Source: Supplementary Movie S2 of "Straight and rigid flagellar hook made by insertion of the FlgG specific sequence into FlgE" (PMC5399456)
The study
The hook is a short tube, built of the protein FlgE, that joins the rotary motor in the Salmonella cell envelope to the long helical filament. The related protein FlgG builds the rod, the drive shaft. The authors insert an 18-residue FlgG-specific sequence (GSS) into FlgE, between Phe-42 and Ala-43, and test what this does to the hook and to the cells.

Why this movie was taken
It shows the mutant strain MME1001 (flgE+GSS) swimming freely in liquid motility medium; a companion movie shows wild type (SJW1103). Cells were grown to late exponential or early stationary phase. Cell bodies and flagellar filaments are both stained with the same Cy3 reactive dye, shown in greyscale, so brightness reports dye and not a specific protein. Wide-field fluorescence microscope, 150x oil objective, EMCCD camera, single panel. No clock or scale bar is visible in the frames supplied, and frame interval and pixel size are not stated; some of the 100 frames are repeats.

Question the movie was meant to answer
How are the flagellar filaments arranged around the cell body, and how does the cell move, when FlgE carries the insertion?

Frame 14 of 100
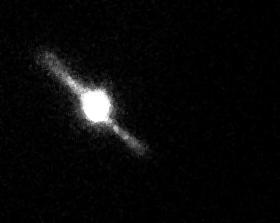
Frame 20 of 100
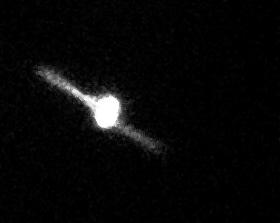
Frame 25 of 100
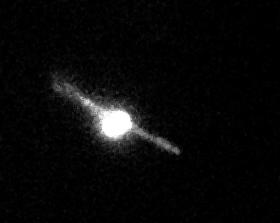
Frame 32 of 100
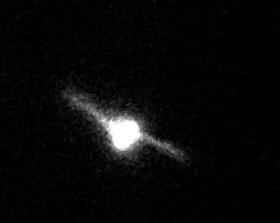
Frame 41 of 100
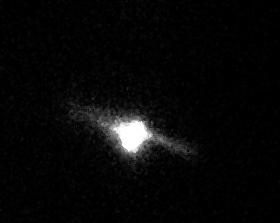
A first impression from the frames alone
The leading group sharpens and blurs once per body roll, as if it sweeps a cone through focus. Seen: the leading group is a narrow, crisp strand in frames 23, 31, 39, 47, 55, 63 and 71, when the stub or bulge tends to show on one flank. It is broad or faint about half a cycle later, around 19, 27, 35, 43, 51, 59 and 67. The match is imperfect, since it is also crisp in 9 and 25. The longer group is relatively sharp in 19, 27, 51 and 59, so the two groups may be partly out of phase. Inference: the leading group is probably attached off-axis or tilted and is carried in and out of focus by the body, rather than loosening and re-bundling. The earlier notes treated this sharpening as irregular tilt or defocus. If it is locked to roll, defocus gives the missing third dimension and could reveal the sense of the roll and the cone angle.

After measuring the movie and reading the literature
Front flagella blur once per body roll
In one filmed Salmonella cell with stiffened flagellar hooks, the forward-pointing flagella turn sharp and blurry once per body roll, probably because the rolling body carries them towards and away from focus, though depth was never measured.

The question is whether the front flagellar group of this mutant cell really goes sharp and blurry once per roll, and whether depth explains it. The decisive test, measuring depth, cannot be run on a single-plane movie, and an indirect focus gauge from the saturated body did not follow the blur. The rhythm is seen; its cause is inferred.

The rhythm is solid for this one cell. Front-group width has a period of 8.0 frames, far above shuffled data, and the frames named crisp and broad do not overlap. A stub on the body flank gives an independent roll clock with a 7.8-frame interval. The group is wider with the stub on one side than at its next showing on the other in 9 of 9 early rolls and 12 of 12 overall. No frames are exact repeats.

The phase suggests circular motion. Sideways angle and width are about a quarter cycle apart, as if one were the in-plane and the other the depth coordinate of an orbit lying to one side of focus. Peak brightness falls as width rises, without detectable loss of light. Motion blur and a flat fan each predict two broadenings per roll, which are not seen. In frames 78-100 the cell still rolls and the arm still swings, but broadening is much weaker. Drift into focus would do this, though the cell also dims.

Real loosening remains possible. Of 11 broad frames, 6 fit one blurred strand better, 3 fit two strands better and 2 are undecided. Most mutant cells have only one or two flagella, but they were not counted here.

The proposed cone needs correcting. Sideways motion is largest near the body, blur is nearly even along the arm, and the arm base moves opposite to the body: more a crank-like orbit than a cone hinged at the body. Neither cone angle nor sense of roll can be extracted. The rear group is weakly modulated, wider on side A in only 6 of 9 early rolls.

Wild type is not a matched control, having no front group, so nothing here can be assigned to the hook insertion. The source paper reports only filaments pointing in different directions and unsmooth swimming, and its figures show no time course. Nearest is the hook-length study in Salmonella, where off-axis wobble and periodic flicker are known; rigid-hook splaying is predicted. What is left as new is one measured example, useful as a caution that apparent bundle loosening may be focus.

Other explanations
1) Real loosening and re-gathering, or two strands, once per roll (about 22%, alone or mixed with defocus). For: 3 of 11 broad frames fit two strands better; even blur along the arm; light conserved. Against: 6 of 11 favour one blurred strand; weakening at 78-100 while roll and swing go on. Figure 2b shows most mutant cells carry only one or two flagella, so a front group of one filament is plausible, but filaments in this cell were not counted. Not excluded.
2) Flat fan seen edge-on and face-on: needs two cycles per roll; half-period R2 0.002. About 2%.
3) Motion blur from the sideways sweep: needs broadening on both fast sweeps; correlation with absolute angular speed 0.04 and -0.02 up to frame 77, though 0.19 in 78-100. About 2%.
4) Camera aliasing of fast filament rotation: should not stay locked to the stub through the movie (0.93). About 2%. The roll rate itself could be aliased, since frame rate is not stated.
5) Irregular tilt or whole-cell bobbing: would not give the 8-frame lock; bobbing should blur both groups together, and zero-lag width correlation is 0.01. About 2%. Slow focus drift may set the strength.
6) Repeats or saturation: no exact repeats; the leading arm is unsaturated, peak about 30-130. Excluded.

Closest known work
NEAREST, PMC6126814 (opened): Salmonella hook-length variants; the bundle pushes the body off axis so it wobbles, and body angular velocity is read from periodic image flicker. Same: altered hook mechanics, wobble, periodic optical signal. Differs: hook length rather than the FlgE insertion; dark-field populations; no resolved front and rear filaments.
PMC6048115 (opened): model in which overly rigid hooks leave filaments splayed. Same: filaments on more than one side. Differs: theory; passages read do not treat roll-locked blur.
PMC4686982 (opened): precession of a tilted flagellum. Differs: E. coli body fixed to a surface, freely pivoting hook.
PMC7332011 (opened): Campylobacter with front and rear flagella filmed at high speed. Differs: polar flagella, wrapping.
PMC5399456 (source, opened).
LEFT AS NEW: only the measurement, in one cell, that leading-group sharpness is locked to body roll in a straight-hook strain. Not found in ten searches.

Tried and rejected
Against or not supporting my reading: body-edge sharpness as focus gauge, r=0.12 with leading width within rolls; two-strand fit preferred in 3 of 11 broad frames; blur growing towards the tip, as a body-hinged cone needs, not seen; antiphase of front and rear widths, as a see-saw needs, not seen, offset about 69 deg; saturated body area, phase not significant; double-frequency width at 78-100, not found; short-window locking p=0.07 (41-77) and 0.61 (78-100). My first report said broadening vanishes late; it is reduced but keeps its sign. Rejected rivals: flat fan, motion blur. First wild-type script failed, rerun.

